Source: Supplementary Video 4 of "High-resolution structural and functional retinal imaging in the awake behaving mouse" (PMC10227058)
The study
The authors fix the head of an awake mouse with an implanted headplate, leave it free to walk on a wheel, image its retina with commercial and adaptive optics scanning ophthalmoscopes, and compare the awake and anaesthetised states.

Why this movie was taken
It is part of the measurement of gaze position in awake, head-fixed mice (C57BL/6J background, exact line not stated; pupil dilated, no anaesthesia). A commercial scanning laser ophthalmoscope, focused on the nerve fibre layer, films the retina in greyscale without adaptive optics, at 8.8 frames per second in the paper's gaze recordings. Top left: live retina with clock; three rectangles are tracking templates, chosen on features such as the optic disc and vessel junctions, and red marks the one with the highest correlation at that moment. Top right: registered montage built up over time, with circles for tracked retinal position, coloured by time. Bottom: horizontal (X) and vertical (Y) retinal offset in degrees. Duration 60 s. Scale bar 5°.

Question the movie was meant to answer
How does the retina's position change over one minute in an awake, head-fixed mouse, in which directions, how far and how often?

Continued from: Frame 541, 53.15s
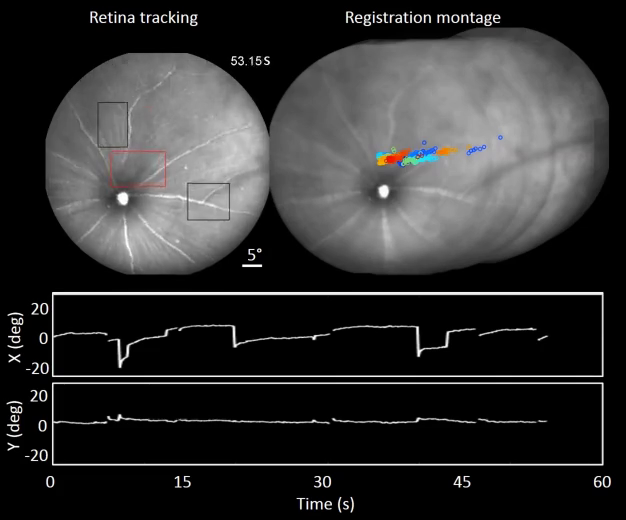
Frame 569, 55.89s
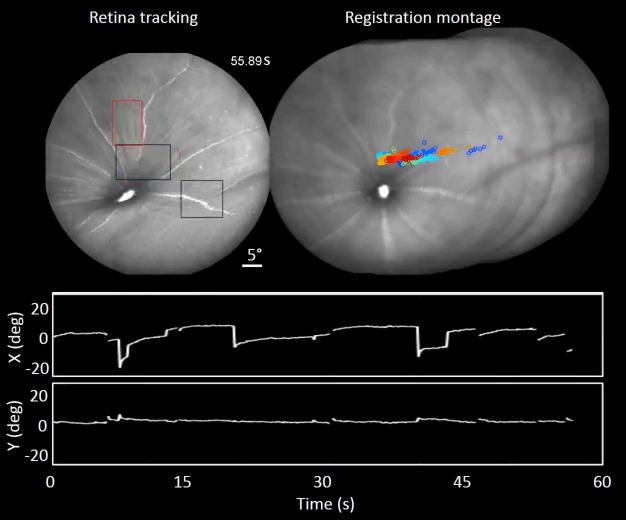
The eye recovers only about half of its blink displacement, then is caught in another fast horizontal movement. The disc moves about 2.4° back in the first 0.8 s but only about 0.6° over the next 1.6 s, while its vertical position barely changes. It slows near +1.5 to +2°, about 4° short of its pre-blink position, so this blink probably did coincide with a lasting change in horizontal tone. That weakens the recurring +6 to +8° set point I proposed at 52.81 s.

At 55.89 s superior retina stays within about 0.5° of its held position, but the disc is slanted across about 4° and the vessel beside it is displaced about 5°. If lines were scanned sequentially, the eye is moving at several hundred degrees per second, in the direction of the three largest saccades. The inferior radial vessels have gone although illumination persists, probably swept out of view, which favours a saccade. The advance trace, however, breaks and resumes near -9° with a small vertical step, so an accompanying blink is plausible.

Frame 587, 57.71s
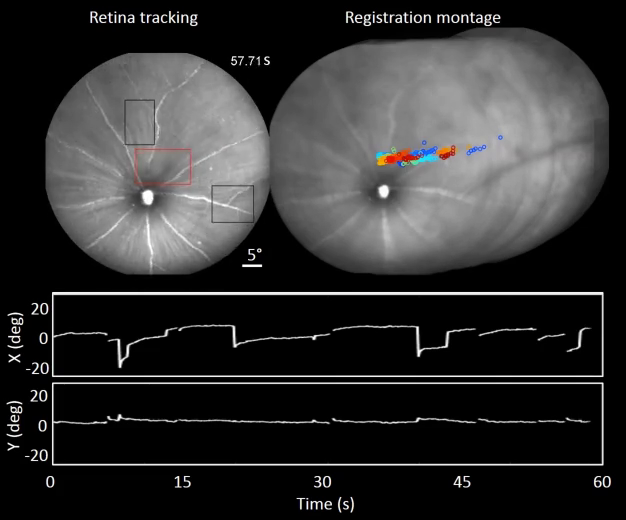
The eye completes the fast movement caught at 55.89 s, holds poorly at the new position, then makes a saccade back. At 56.12 s the disc lies about 13° horizontally from its held place, near -11°, and about 3° lower in the field. About half of that vertical shift fades within 0.25 s, like the passing component of earlier blinks, but illumination stays even, so an accompanying blink remains unproven.

The disc then creeps back roughly 3° in a second, faster than during the hold near -7° after 40 s and without clear deceleration. Gaze-holding strength or horizontal tone therefore probably varies between excursions.

Between 57.49 and 57.71 s the disc moves about 12.5° horizontally and under 1° vertically; straight vessels show a completed saccade, probably a burst in the opposing horizontal motor neurons. It lands near +5 to +6°, past its position before the excursion, and the advance trace creeps toward +7°. I therefore dismissed a recurring +6 to +8° range too readily at 55.89 s.

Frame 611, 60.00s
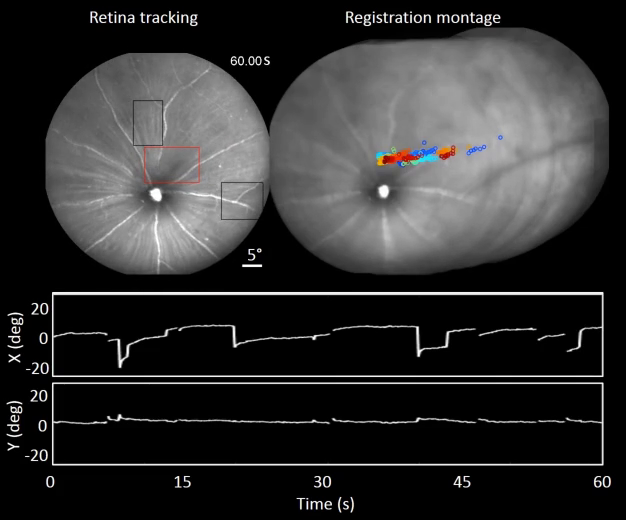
The eye glides onward after its return saccade, then holds to the end with no further saccade or blink visible. The disc moves about 2° horizontally in 1.2 s, then stays within about 0.5°, leaving the trace near +7°. Vertically it jitters by about 1°, ending slightly higher.

The return saccade at 43 s was also followed by roughly 2° of onward drift, while saccades the other way slid back. In both cases the globe drifts toward the same side, as if tonic firing and orbital elasticity pull it toward a preferred region near +6 to +8°. The long stay near +1 to +3° after the 20 s saccade shows that this is not a fixed centre.

Over the minute, gaze spans about 28° horizontally, but only several degrees vertically outside probable blinks. About half a dozen fast horizontal shifts exceed 10°, separated by seconds of slow drift or holding. Attempted head turns may drive them; body movement is not recorded here.

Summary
Six extraocular muscles under brainstem control turn the globe. The retina is fixed inside it, so the optic disc and vessels report gaze. The eye mostly alternated between slow drift or holding and fast horizontal saccades. Large saccades near 7.3, 19.8, 39.8 and 56 s went one way, by about 13-19° where they landed, the last perhaps with a blink; the one near 39.8 s overshot to about 23°. Return movements near 8.1, 43 and 57.6 s covered about 9.5-12.5°. The eye often drifted for a second or more after a saccade, then slowed, as expected if the motor burst and the sustained firing were mismatched and elastic orbital tissue moved the globe. Long holds near +8° (about 15-19.5 s and 33-39.7 s) show that holding could also be steady, but the eye also rested near 0° around 24-28 s, so no single fixed centre fits. Probable blinks near 6, 13.7, 30.3, 46.4 and 53 s darkened part of the scan and displaced the retina. Attempted head turns may drive the saccades, but the body was not recorded.

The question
The movie answers this clearly for horizontal displacement and partly for event counts. Gaze ranged over about 28° horizontally (-20° to +8°), but only several degrees vertically outside probable blinks. Six fast shifts exceeded 10°, roughly one per 10 s but irregularly spaced, with a seventh close to 10° near 8.1 s and several smaller ones. In other work, saccades of head-restrained mice averaged about 12° [PMC7284311], similar to these. Frames at 7.18-7.41, 19.73-19.96, 39.69-40.03, 42.89-43.11, 55.89-56.12 and 57.49-57.71 s show the large shifts, and the final traces and elongated montage track show the overall range. Trace gaps, sheared scans and 8.8 frames per second leave small events, peak velocity and some blinks uncertain. The trace is drawn increasingly ahead of the retina, by almost a second near the end. One minute from one eye cannot establish a typical rate.

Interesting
1. After large saccades in either direction, the eye usually drifted toward positive offset. A tonic vestibular or visual bias, or a preferred posture, could explain this better than a fixed leaky centre. Confidence is moderate for the pattern, low for the cause. Record both eyes in darkness and with stationary or moving visual surrounds.

2. Probable blinks displaced the retina downward in the field, by up to nearly 8°, and vertical offset often recovered faster than horizontal. Globe retraction with muscle co-activation may add to separate horizontal resets. Human blinks also rotate the eye briefly before it returns [PMC10466800]. Confidence is moderate to high for the displacement, seen in all five, and low for the mechanism. Film the lid during air-puff blinks, record electromyograms, and weaken retractor bulbi.

3. Drift after saccades varied: the hold near -7° after 40 s was fairly stable, but the eye crept about 3° in a second after 56 s. Arousal or locomotion might change gaze-holding strength. Confidence is low, with few events. Compare drift rates at matched eccentricities against wheel speed and pupil size, using an undilated fellow eye.

